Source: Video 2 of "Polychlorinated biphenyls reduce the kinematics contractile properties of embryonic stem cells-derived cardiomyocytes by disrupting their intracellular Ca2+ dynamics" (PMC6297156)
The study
The authors differentiate mouse embryonic stem cells (R1 line) through embryoid bodies into perinatal-like cardiomyocytes, which form compact beating syncytia. They expose them for 24 h to Aroclor 1254, a mixture of polychlorinated biphenyls (PCBs), at 1 or 2 µg/ml, or to DMSO as control, and study contraction and intracellular calcium handling.

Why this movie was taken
It is one of three example recordings (control, 1 µg/ml, 2 µg/ml); this one is a syncytium after 24 h in 1 µg/ml Aroclor. Embryoid bodies were plated on gelatin-coated glass-bottom dishes on day 5, treated on day 15, and filmed in a Nikon BioStation IM at 37 °C and 5% CO2. Single greyscale panel; no fluorescent marker is described for these videos. Videos were captured with Snagit software, and many frames in the file are repeats. Movement in such videos was tracked to calculate beat frequency, contraction velocity, contraction force and kinetic energy. No clock or scale bar is visible in the frames supplied; frame interval and scale are not stated.

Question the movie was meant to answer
How does a cardiac syncytium move after 24 h in 1 µg/ml Aroclor, in rhythm, speed and extent?

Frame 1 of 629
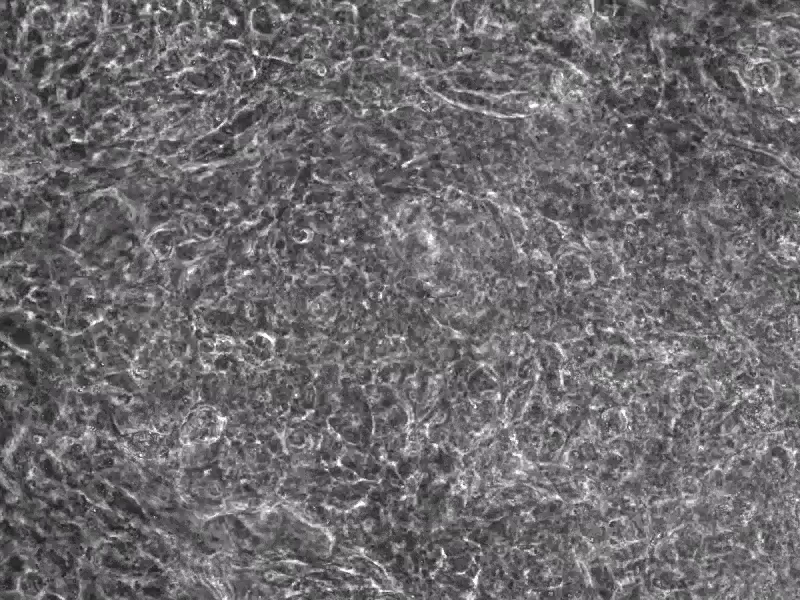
The culture is a dense sheet of stem-cell-derived heart tissue, in which cardiomyocytes are coupled into a syncytium and probably mixed with non-muscle cells from the same embryoid body. In such tissue, a spontaneously firing cell depolarises its neighbours through gap junctions. Calcium entering through L-type channels triggers ryanodine receptors to release more from the sarcoplasmic reticulum, and myofilaments shorten. SERCA and the sodium–calcium exchanger then clear the calcium, so the tissue relaxes. Beat rate therefore reflects pacemaking, while the speed and extent of movement depend on calcium release and removal, the myofilaments, and the drag of attached neighbours.

Aroclor could disturb several of these steps; in other work, some PCBs sensitise ryanodine receptors, which can make calcium stores leaky. This recording reads out only the mechanical result after 24 h of exposure.

At this moment the tissue is confluent and structurally continuous: crowded, overlapping cells fill the field, with elongated cells or fibre-like bundles running between rounder ones and no obvious gaps or widespread detachment. Refractive edges supply the contrast, so sarcomeres and calcium are not seen and cell types cannot be assigned. One frame cannot show whether the syncytium is resting or contracting; the displacement of these edges in later frames will.

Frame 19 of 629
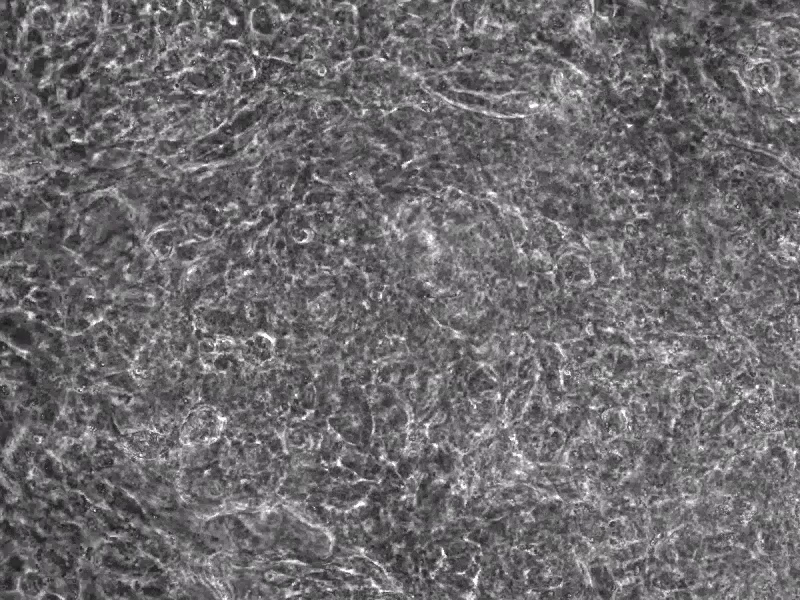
The syncytium gives one strong, brief beat at the start of this interval and then relaxes. Around frames 3–5 the tissue left of the central mound draws inward. The small rounded cell above the bright-edged pair moves by about half its own width toward a zone between the pair and the mound, and the elongated cells above it move a little further. The pair and the larger rounded cell below move about half as far, toward the same zone, so this is convergence rather than a one-way slide. The small cell's rim also fades, as if the tissue thickened or tilted through focus. By frame 7 the cells are nearly home, and they stay there through frame 19.

This elastic return fits shortening followed by relaxation rather than migration, which would leave cells displaced. Frame 1 was therefore near the resting position. Underneath, a calcium transient probably activated the myofilaments, and calcium removal then let stretched neighbours and matrix pull the cells back. One beat sets no rhythm, repeated frames obscure its duration, and nothing here assigns it to Aroclor.

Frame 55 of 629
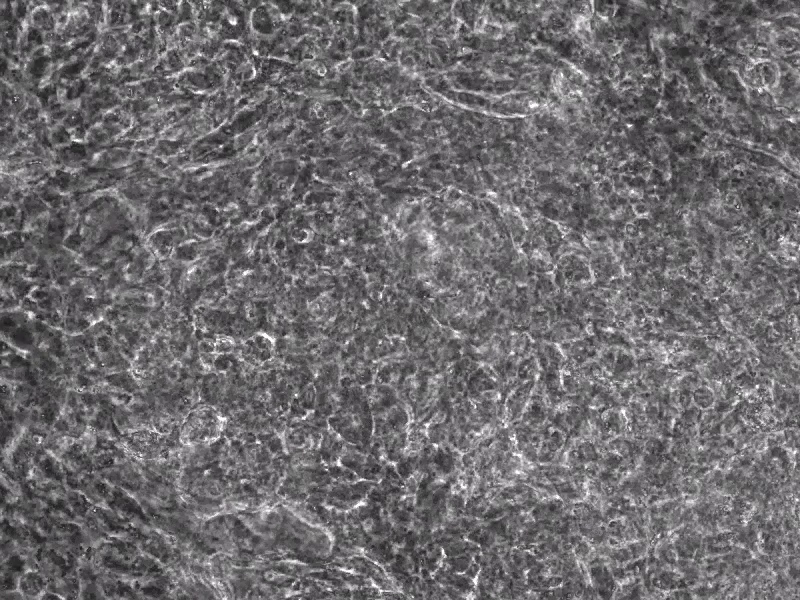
The syncytium beats twice in this interval, near frames 21 and 39, and relaxes after each, which makes a spontaneous rhythm likely. Both times the small rounded cell shifts toward the zone between the bright-edged pair and the central mound, its bright rim fades, and the elongated cells beside it lose their sharp edges, so the tissue probably also thickens or tilts through focus as it shortens. The pair and the larger rounded cell below travel less, but toward the same zone. Two frames after each shortened view only about a sixth of the displacement is left, and the cells are settled by frame 55.

Shortening and most of the recoil thus take only a few frames, followed by a longer quiet phase. This suggests that calcium clearance and myofilament detachment are quick enough to allow full mechanical relaxation, with no visible sustained contracture. The three beats so far, near 3, 21 and 39, are about 18 frames apart, a first sign of a regular pacemaker.

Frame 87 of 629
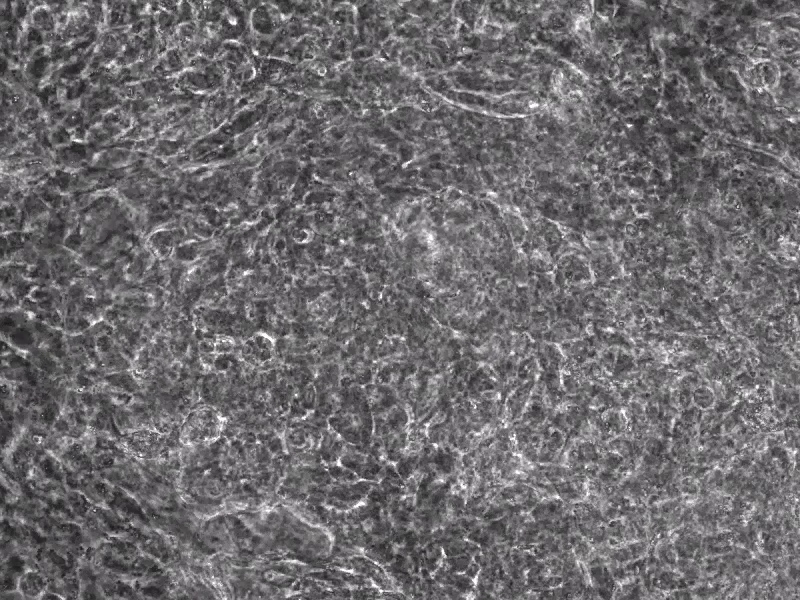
The syncytium beats twice more, near frames 57–59 and 77, and the same cells repeat nearly the same movement. The first beat holds the tissue shortened in views at both 57 and 59 and lets it go by 61; the second is already almost home by 79. Each time the small rounded cell moves by about half its own width and its bright rim fades, while the bright-edged pair and the larger rounded cell move about half as far or less, converging on the zone beside the central mound. This repeatability suggests that each activation recruits the same contractile cells against the same passive attachments.

The beats near 3, 21, 39, 57 and 77 are 18–20 frames apart, so a regular pacemaker with a cycle near 18–19 frames now fits best. The two-view hold at 57–59 may reflect repeated frames rather than a longer contraction. Full recoil before the next beat suggests that calcium falls enough each time to release the myofilaments, although a small diastolic leak would not show here.

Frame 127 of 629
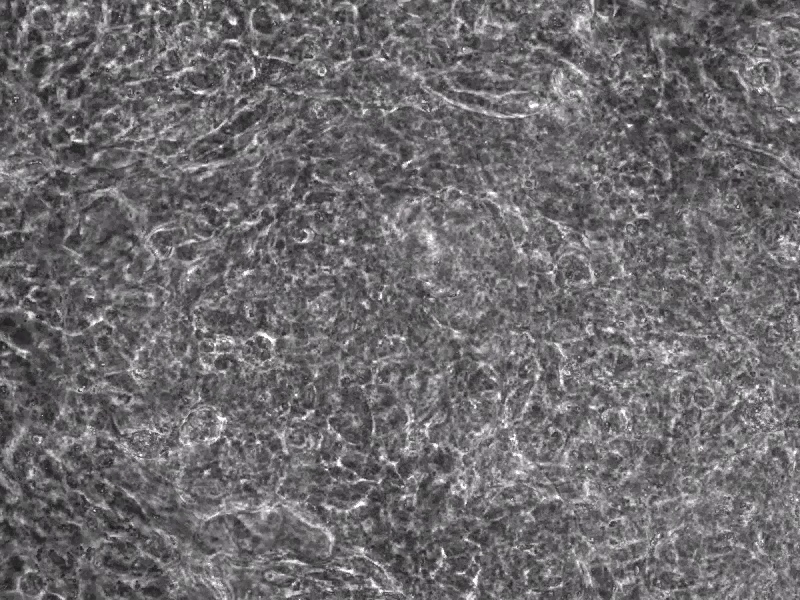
The syncytium beats twice, strongly near frame 95 and faintly near 115, and rests in between. At 95 the small rounded cell moves toward the zone beside the central mound by nearly half its width and its rim fades, the bright-edged pair and larger rounded cell follow over a shorter distance, and almost everything is home by 97. At 115 the small cell and the elongated cells above it are displaced by only about a seventh of a full beat, and by 127 all are at rest.

The faint beat is probably a normal one caught late. Its residual displacement is kept in the elongated cells and the small cell while the larger rounded cell has almost recovered, the same pattern seen two frames after the strong beat at 21. Its peak would then have fallen between captured frames; a weaker calcium release is the alternative. The 18–20-frame spacing continues, with no pause and no lasting displacement, so calcium probably falls low enough between beats to keep the myofilaments off.

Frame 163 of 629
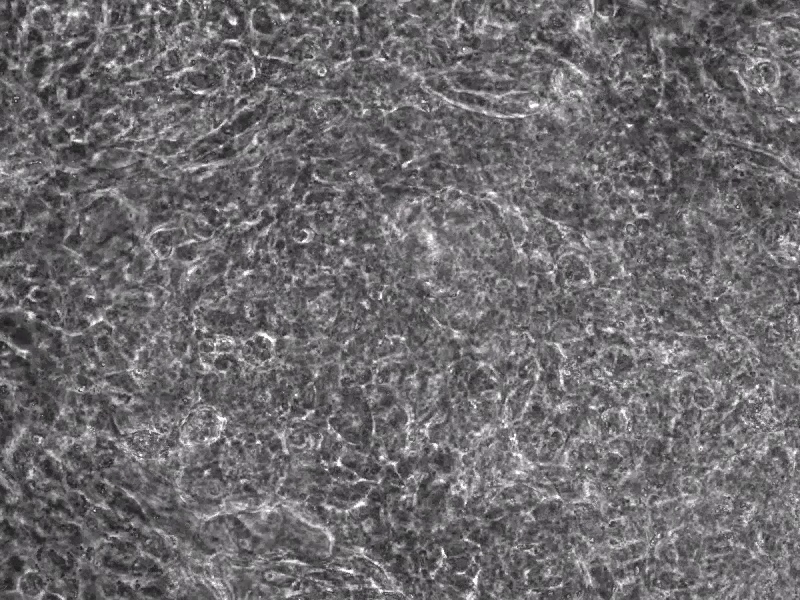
The syncytium beats twice, and both beats are caught away from their peaks. Near frame 133 the small rounded cell and the elongated cells above it are displaced only slightly, while the larger rounded cell has nearly recovered, so this is probably the end of a recoil, as at 115. The cells are at rest at 147; at 149 the bright-edged pair and small cell have begun to move toward the zone beside the central mound while tissue on the far side of the mound is still almost still. That looks like early shortening. The cells are nearly back by 151–153 and quiet through 163.

The visible excursion lasts only a few frames, so the calcium rise that probably drives it must be cleared fast enough to let the myofilaments release. The pair starting before distant tissue means the pull begins in the patch and spreads outward, though mechanical delay or electrical conduction could each cause that. The two beats fit the 18–19-frame cycle, allowing for the phase at which each was caught. The resting position shows no contracture.

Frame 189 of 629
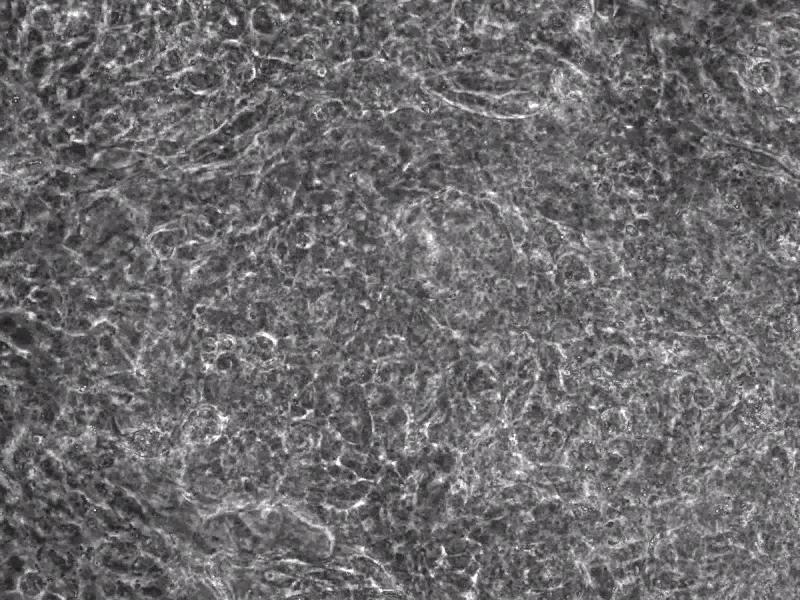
The syncytium beats fully near frame 169 and again near 188, and the current frame catches it already relaxing. At 169 the small rounded cell moves by about half its width and loses its bright rim, and the bright-edged pair and larger rounded cell converge with it; all are home by 171. That excursion is as large as at 77, so the faint beats before it did not mark a loss of strength.

The next beat begins by 187, when the pair and small cell have moved but tissue beyond the central mound hardly has. At 189 the elongated cells are still displaced by about half of a full beat, while the larger rounded cell has mostly recovered. The peak therefore probably fell between these views and recoil is under way, with calcium presumably already falling. The elongated cells recover last, perhaps because they shorten longer or because neighbours drag on them. The beats are again about 19–20 frames apart, as a regular pacemaker would give.

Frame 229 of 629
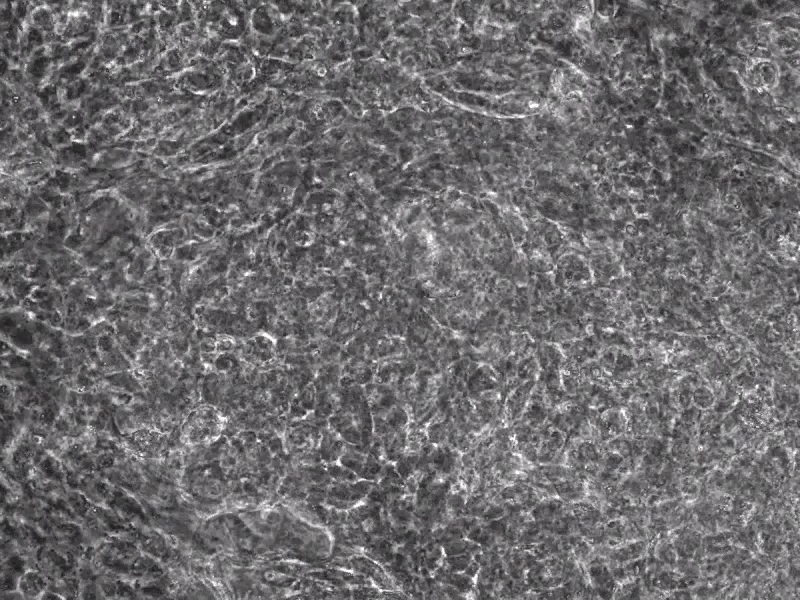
The syncytium relaxes fully from the beat near frame 188, beats strongly near 209, and at the current frame is finishing another beat. At 209 the small rounded cell shifts by about half its width, its rim dims, and the bright-edged pair and larger rounded cell converge with it on the zone beside the central mound. By 213 everything is home, and it stays so through 225.

At 229 the small cell and the elongated cells above it are displaced by about a quarter to a third of a full beat, while the larger rounded cell is closer to rest. This is the pattern of late recoil, since early shortening at 187 moved the bright-edged pair as much as the elongated cells. The peak thus probably fell just before this view, and the beat need not be weak.

The beats near 188, 209 and 229 are about 19–21 frames apart, so the pacemaker stays fairly regular, with mild variation that ion-channel gating, calcium cycling or repeated frames could produce. The return to the same resting position shows no contracture.

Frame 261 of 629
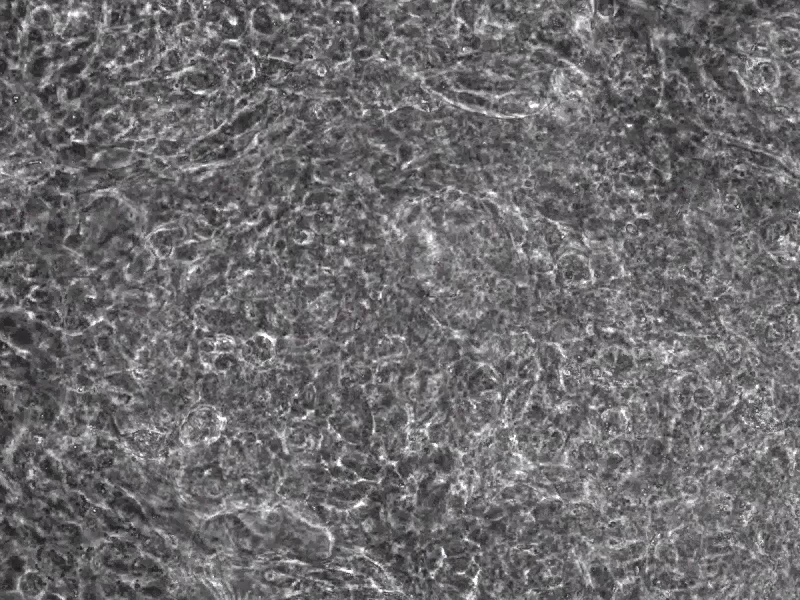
The syncytium completes the relaxation seen at 229, rests, and fires one more quick beat. The cells are home by 233 and just starting to move at 245. At 247 the small rounded cell is well displaced toward the zone beside the central mound with a dimmed rim, and by 249 it is nearly back, where it stays through 261. The larger rounded cell is much less displaced at 247 than in a full beat, which suggests that the peak passed between 245 and 247 and recoil had begun.

Shortening, peak and most of the recoil therefore fit inside about four frames, so calcium is probably still cleared quickly enough for full mechanical relaxation, and the same patch is recruited. This beat follows the last one by about 18 frames, within the 18–21-frame range seen so far. Frame timing is unknown, so this rhythm cannot be given as a rate or linked to Aroclor.

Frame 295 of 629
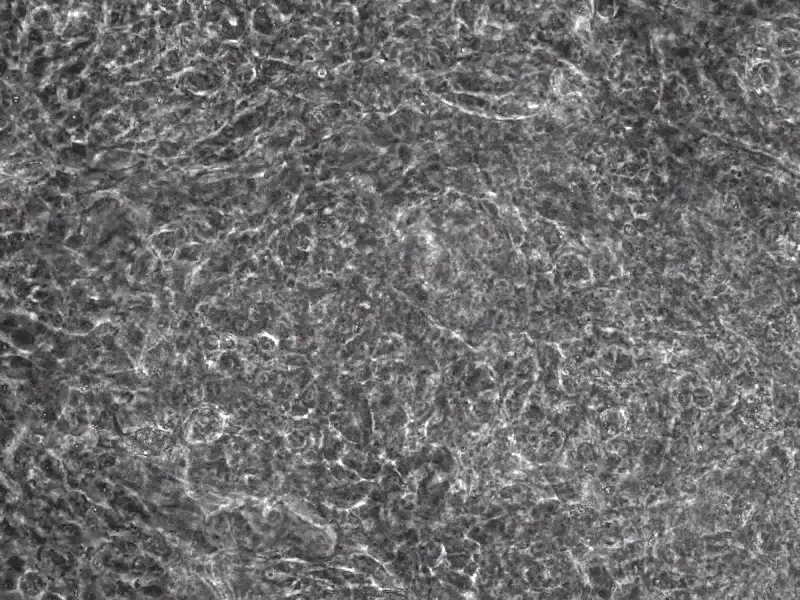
The syncytium fires three times here, near frames 263, 279 and 295, relaxing fully between beats. At 263 and 295 the small rounded cell moves by about half its width and loses its bright rim, the bright-edged pair and larger rounded cell move toward the same zone over about half that distance, and the left edge of the central mound is drawn back slightly toward them. At 279 the larger rounded cell has already recovered more than the elongated cells, so this beat was probably caught in recoil rather than weakened.

The tissue between the pair and the mound is squeezed together while the tissue outside the patch, away from the mound, is stretched. Active shortening is therefore probably concentrated inside the patch, pulling on more passive surroundings. On the far side of the mound cells move only about a tenth as far.

From 247 to 295 three cycles take about 48 frames, near 16 each, against 18–21 before. The pacemaker may have quickened briefly, although uneven screen capture could also shorten the apparent cycle.

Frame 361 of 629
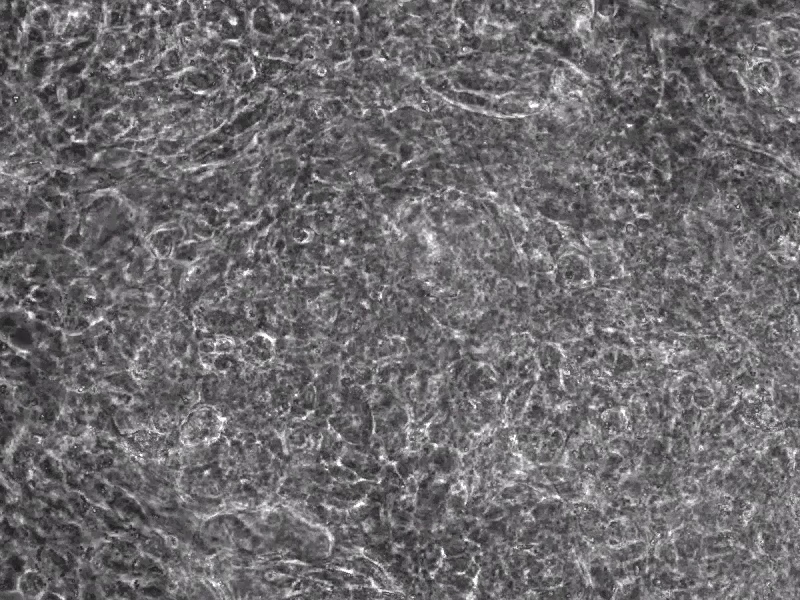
The syncytium relaxes from the contraction caught at 295 and beats three more times, near frames 313, 331 and 351. Recoil from 295 is quick: about a fifth of the displacement remains at 297 and a tenth at 299. At 313 and 331 the small rounded cell again dips toward the zone beside the central mound and its rim fades, and the bright-edged pair and larger rounded cell converge with it. At 351 only about a third of a full displacement is left, mostly in the elongated cells and small cell, so that beat was probably caught late in recoil.

By 361 the small cell has its bright rim, the pair its whole outline, and the larger rounded cell its resting shape. The tissue beneath it has slid back, away from the central mound, so the pull reaches further than the rounded cells themselves.

The four cycles span 18, 18 and 20 frames after 295, so the brief quickening to about 16 has ended. Full return to rest between beats suggests that calcium still falls far enough to switch the myofilaments off, with no visible contracture.

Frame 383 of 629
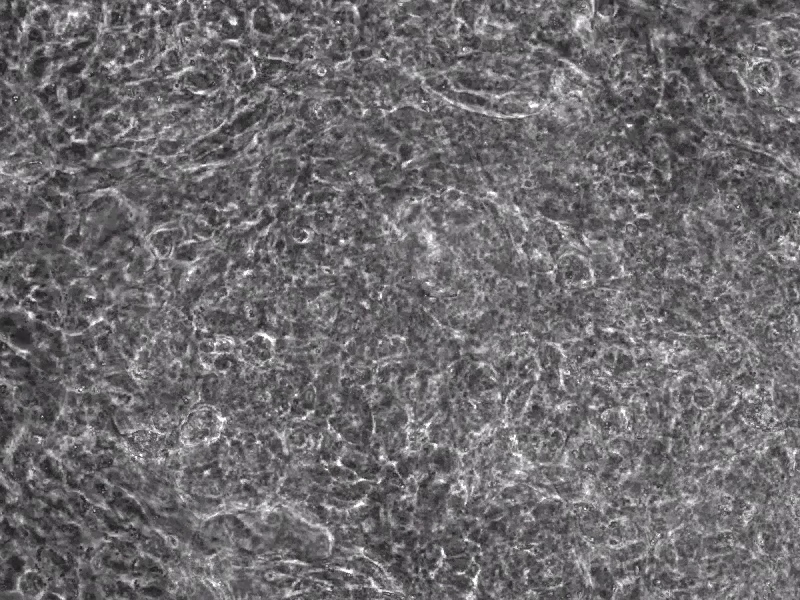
The syncytium fires another brief, full beat and recoils. Its cells are at rest through frame 368, shortened at 371–372, almost home by 375–376 and quiet through 383. In the contracted view the small rounded cell's rim dims, the elongated cells beside it separate along a dark line, and the nearby bright-edged cell loses part of its lower outline, as in the strong view at 295. The bright-edged pair and the larger rounded cell also move toward the zone beside the central mound, as far as in the other strong beats. The same contractile patch is therefore still recruited. Near-complete recoil within four frames of the shortened view suggests that calcium removal and myofilament release still keep pace with activation.

This beat follows the one near 351 by about 20 frames. Since 295 four cycles have taken about 76 frames, or 19 each, so the pacemaker remains near-regular, with some apparent variation that repeated frames could partly create.

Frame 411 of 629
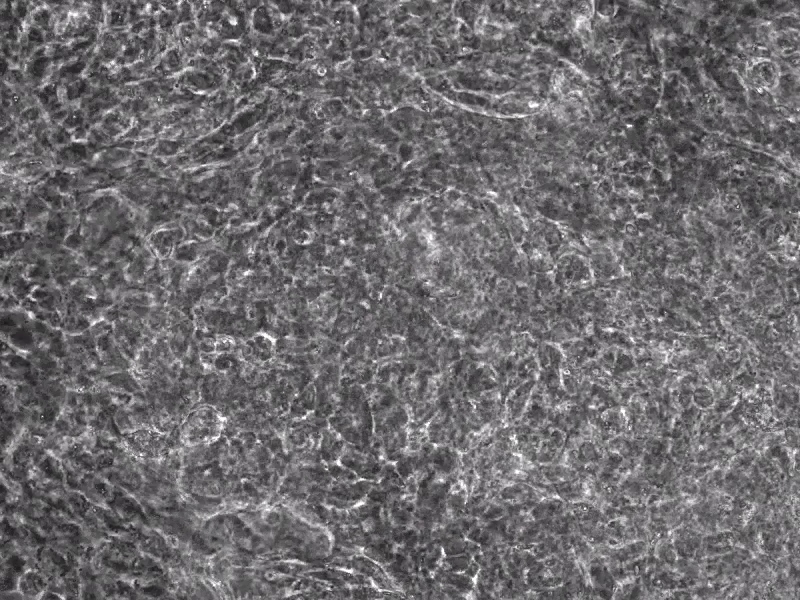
The syncytium beats twice, fully near frame 391 and again near 409, and the current frame catches it late in relaxation. At 391 the small rounded cell moves by about half its width, its rim fades, and the bright-edged pair and larger rounded cell converge with it; almost everything is home by 393. The cells then rest through 407. By 409 the small cell, the pair and the larger rounded cell have all moved over about six-tenths of a full beat, in the proportions seen as the patch shortens. By 411 the small cell is almost home, but its rim is still dim and the bright-edged cell's lower border remains weak.

Most sideways recoil is therefore done within about two frames, while tissue height or tilt seems to recover slightly later. Calcium is probably already falling, with a few remaining cross-bridges or viscous drag from passive neighbours slowing the last part, although blending of captured frames could mimic this lag.

The two beats follow the one near 371 by about 20 and 18 frames, which supports a near-regular pacemaker with no contracture between beats.

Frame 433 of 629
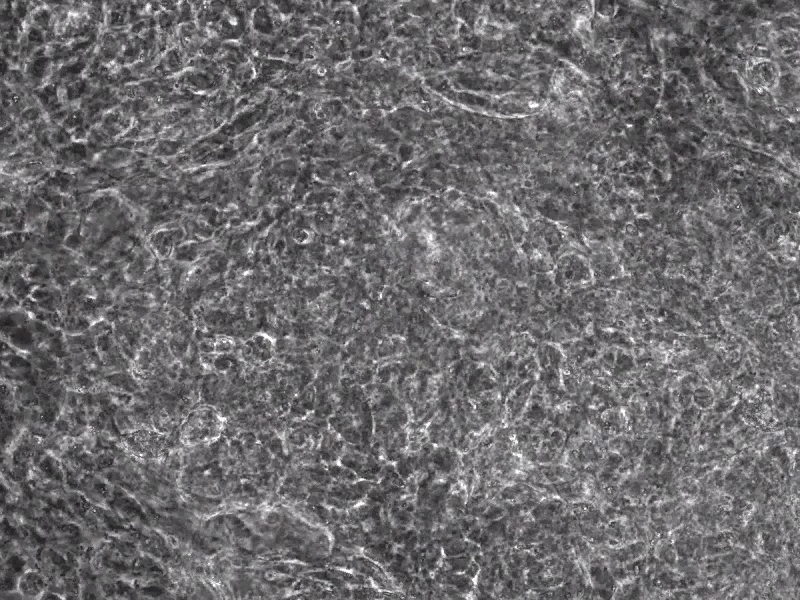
The syncytium finishes relaxing from the beat near frame 409, rests, and fires one more beat that is only just caught near 429. The small rounded cell, already almost home at 411, has its bright rim again by 415, and the nearby bright-edged cell regains its lower border. The lag in tissue height or tilt was therefore short: within about four frames, the last cross-bridges had probably detached and elastic neighbours had restored the resting shape.

The cells are at rest through 427. At 429 the small cell and the elongated cells above it are displaced by about a fifth to a quarter of a full beat, while the larger rounded cell is nearer rest, and by 433 all are home. These are the proportions of late recoil, so the peak probably passed between 427 and 429; a weaker beat cannot be excluded. It comes about 20 frames after the one near 409, so the rhythm continues without a pause. Low resting calcium then presumably keeps the myofilaments off, and the stable resting position shows no contracture.

